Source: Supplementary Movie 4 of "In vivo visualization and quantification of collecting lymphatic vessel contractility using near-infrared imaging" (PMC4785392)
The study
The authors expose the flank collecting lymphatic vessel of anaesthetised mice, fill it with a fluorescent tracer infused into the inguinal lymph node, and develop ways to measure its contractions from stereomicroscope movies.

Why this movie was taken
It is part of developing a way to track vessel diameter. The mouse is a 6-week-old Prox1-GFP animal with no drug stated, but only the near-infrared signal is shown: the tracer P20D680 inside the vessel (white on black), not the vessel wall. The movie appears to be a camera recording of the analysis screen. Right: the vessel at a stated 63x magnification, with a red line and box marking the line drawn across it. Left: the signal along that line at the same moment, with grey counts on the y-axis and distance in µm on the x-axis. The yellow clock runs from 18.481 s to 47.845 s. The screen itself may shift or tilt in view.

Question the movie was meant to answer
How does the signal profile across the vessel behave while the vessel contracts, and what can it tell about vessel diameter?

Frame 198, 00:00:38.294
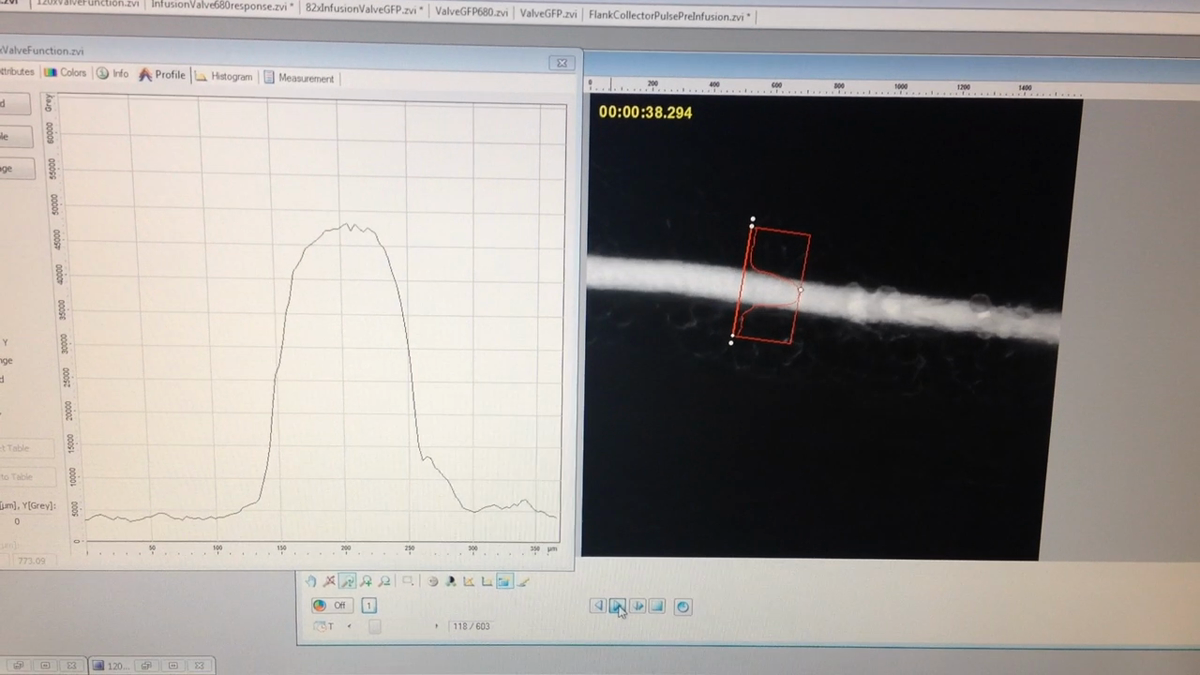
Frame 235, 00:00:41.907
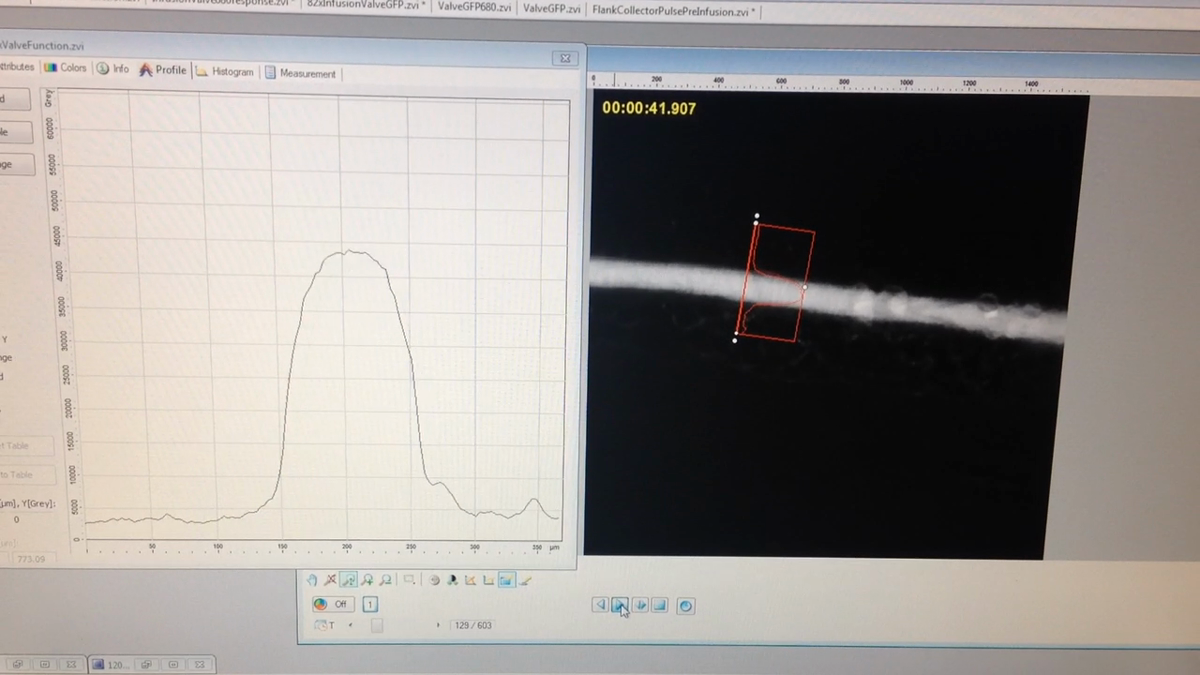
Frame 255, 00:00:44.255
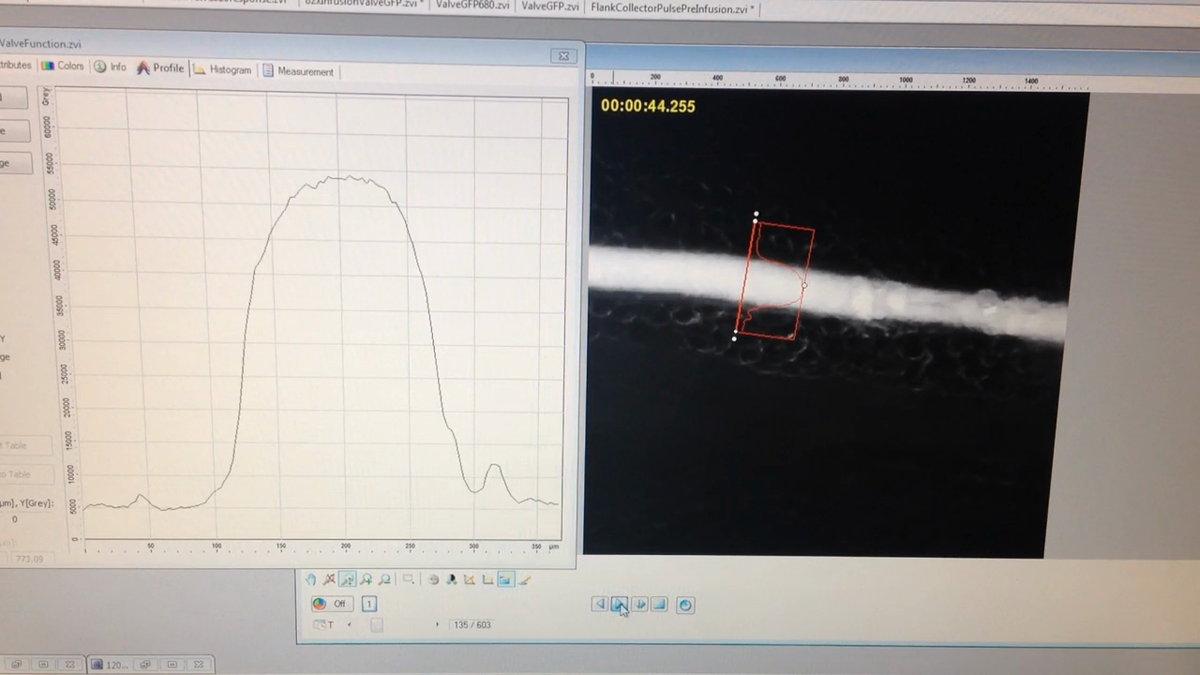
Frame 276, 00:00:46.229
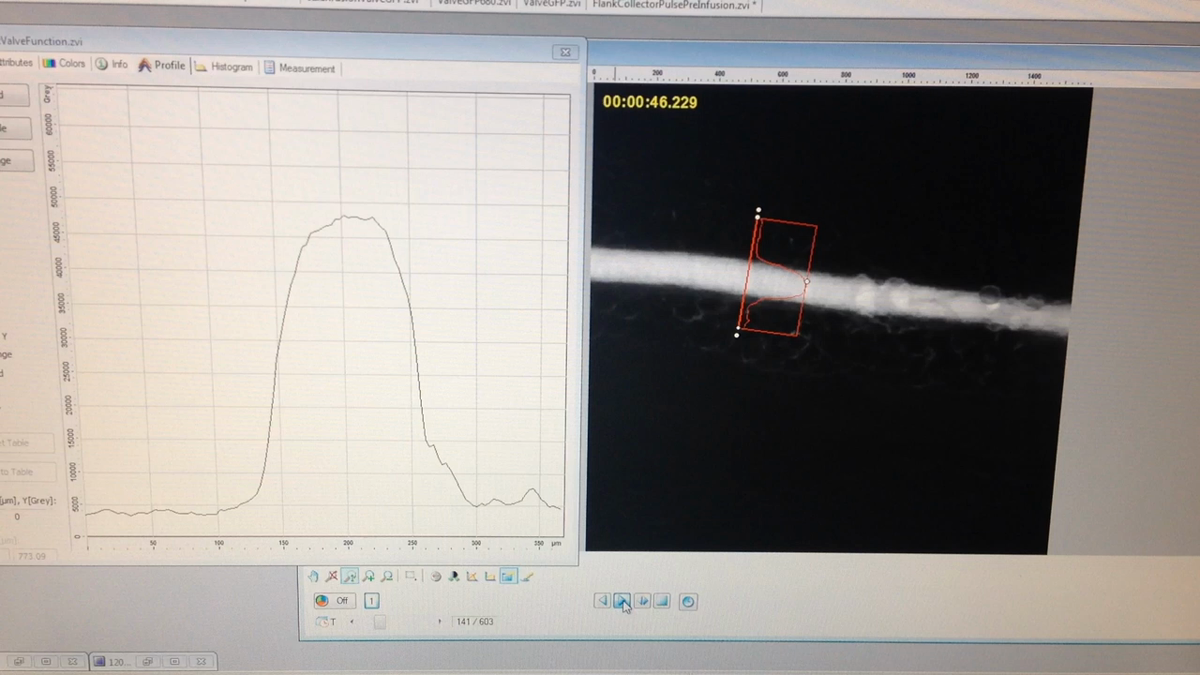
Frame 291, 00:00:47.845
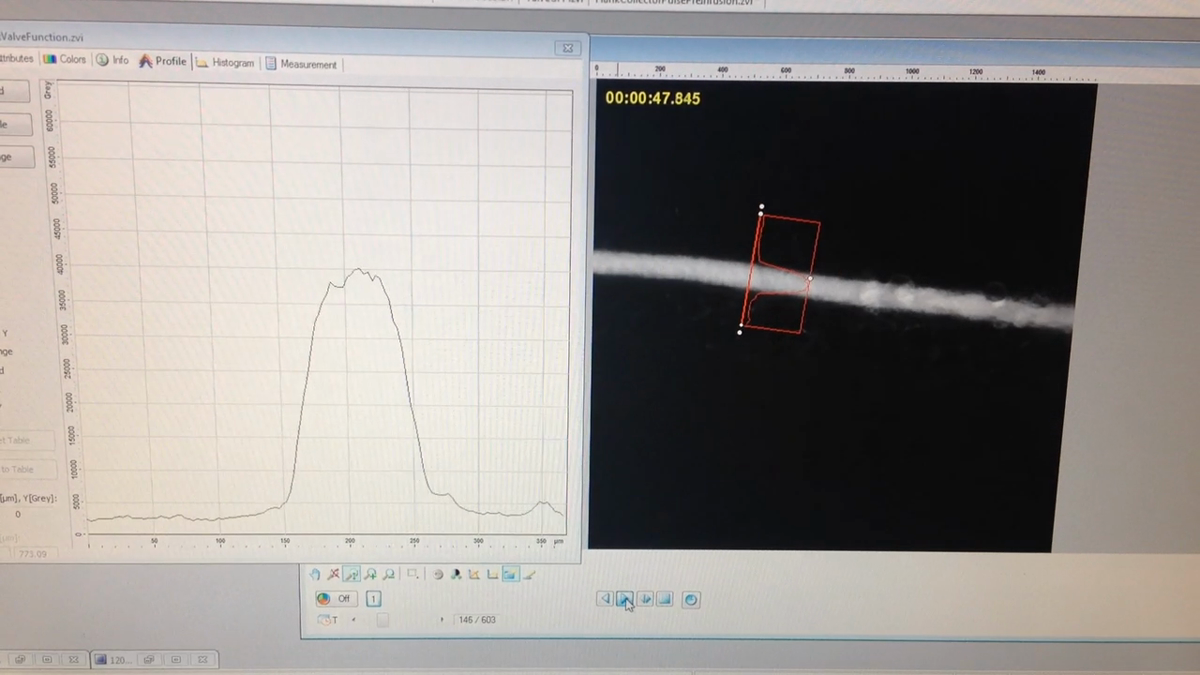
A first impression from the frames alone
Lymph keeps entering the measured segment, and the far segment starts to squeeze, while the valve seam suggests closed leaflets. Seen: in the fourth cycle the dark midline seam is back from about 43.2 s, yet the measured segment widens on to 152 µm at about 44.9 s. The far part then narrows about 0.3 s before the measured segment, while the seam is near its most distinct (about 45.6 s). Earlier beats show a similar order at the turn to contraction. Established: a shut one-way valve stops inflow from upstream, and an upstream segment that squeezes first should push the leaflets open. Inference: the seam, the assumed flow direction and a fully closed valve do not fit together easily. Options are leaflets close together but still leaking forward, filling of the measured segment from its other end, the far part emptying away from the valve, the valve facing the other way, or a seam that is not a valve (a tracer-poor streamline or the edge of an overlying cell). Each would change which way lymph moves in this segment.

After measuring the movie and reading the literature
Lymph vessel keeps widening behind a shut valve
At one valve in a mouse flank lymph vessel, in 11 of 12 beats across two movies, the valve shut before the segment beyond it had finished widening, which suggests, but does not prove, that the end of filling came back from the downstream side.

A collecting lymph vessel is a chain of small pumps separated by one-way valves. In the textbook cycle a relaxing segment fills through its open inlet valve, which shuts when that segment contracts. The first reader suspected that here the valve looked shut while the segment beyond it was still widening.

What cannot be tested comes first: no file records flow or pressure, so where the late filling comes from is inference. One measured movie also lacks the pattern. In post-infusion Movie 2, at lower magnification, none of eight beats shows it; all six detected closures come after narrowing begins, the textbook order.

In Movie 4 the reader's observation holds. The tracer pattern at the valve switches abruptly between a bright core and a flat profile with a dark seam. The seam state begins before peak width in four of four beats, the first by only about one source frame. In beat four it lasts from 42.4 to 46.4 s and holds 71% of the widening. The 0.3 s far-side lead is shorter than one source frame.

Movie 3 shows the leaflets themselves in GFP at what landmarks indicate is the same site, though not together with the tracer. They taper leftward, and tracer comes from the node on the right, so the far part is upstream. They press together in seven of eight beats, 1.2-2.7 s before the downstream segment is widest, and 36-64% of its widening follows. Upstream widening nearly stops at that moment in seven of seven; in Movie 4 it stops in one beat and only slows in three. The leaflets reopen about a second after the upstream part begins to squeeze.

At this one valve, then, in 11 of 12 beats, the seam is best read as shut leaflets, with late filling from the downstream end. A forward leak out of the image plane, or a change of vessel shape, remains possible. A pressure balance is a plausible cause: closure lengthens in Movie 4 as upstream distension falls, and the Movie 3 beat that never closes has the widest upstream segment. The same relation is weak across the seven Movie 3 closures.

The paper shows stills and states an opening and closing order but, in the parts read, does not plot valve state against both widths. Reverse flow at lymph valves is known from models and Doppler recordings in mice. What is left as new is the timing, at one site. Particle tracking with GFP leaflets would decide it.

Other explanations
1. Leaflets look shut in projection but leak forward (15%). For: out-of-plane gaps cannot be excluded, and in Movie 4 the upstream side still widens after closing in 3 of 4 beats, so inflow from upstream continues or the upstream part is itself relaxing. Against: a passive valve shut by reverse pressure should not pass forward flow; upstream does not narrow to supply the widening.
2. Shape change without net filling, so that projected width rises (8%). For: widths are two-dimensional. Against: NIR brightness rises with width, in an auto-exposed recording.
3. Seam in Movie 4 is a streamline or overlying edge (4%). Against: two-state switching with the beat and its place on the GFP leaflet line. The closure finding in Movie 3 does not depend on it.
4. Valve facing the other way (under 2%). Against: leaflet shape and tracer route.
5. Exposure, drift or display artefact (under 2%). Against: repeats in the directly exported Movie 3.
6. Far part emptying away from the valve: compatible with the main account and probable. Upstream width falls while the valve is shut; where the volume goes was not seen.

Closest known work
NEAREST OPENED: PMC6650476 (passages), a lattice Boltzmann model with real leaflets. It reviews valves biased open with significant backflow, and states that retrograde flow at a valve can arise from downstream contraction or upstream relaxation. Same: reverse flow closing a lymph valve. Differs: a simulation.
PMC4932526 (passages opened): Doppler OCT of mouse lymphatics draining to the popliteal node; 5 of 37 pulsatile recordings had transient backflow after or between pulses. Same: in vivo reverse flow between pulses. Differs: valve state and diameter are not tied to it in the passages found.
PMC4785392 (source, opened): see above.
Abstract openings only, not opened: PMC5608746 (suction fills through the inlet valve), PMC7600536 (raised downstream pressure and pacemaking), PMC12148206 (pressure and retrograde contraction waves).
LEFT AS NEW: the in vivo timing of leaflet closure before peak downstream width at one valve. The literature search was limited to openly licensed papers.

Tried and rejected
Valve facing the other way and a non-valve seam: rejected from Fig 1, Movie 1 and Movie 3. Far-side lead as evidence in one beat: rejected, 0.24 s is less than one source frame. Upstream distension setting closure length: narrowed to a suggestion. It is monotonic over four Movie 4 beats, where time is confounded, but weak over the seven Movie 3 closures (r about -0.65 for duration and -0.4 for closed share, worked by hand from the a check values). Steepest-gradient widths in Movie 3 were jumpy upstream and replaced by half-height edges. An apparent closure at Movie 3 frames 179-194 was dropped: leaflet spread is low only because the vessel is narrow. Red-box centroid as a registration check was spoiled by the moving profile curve. Pre-infusion Movie 2 was mis-centred and not used. Propagation direction within the downstream segment: lags of 0-0.09 s are too small to interpret.

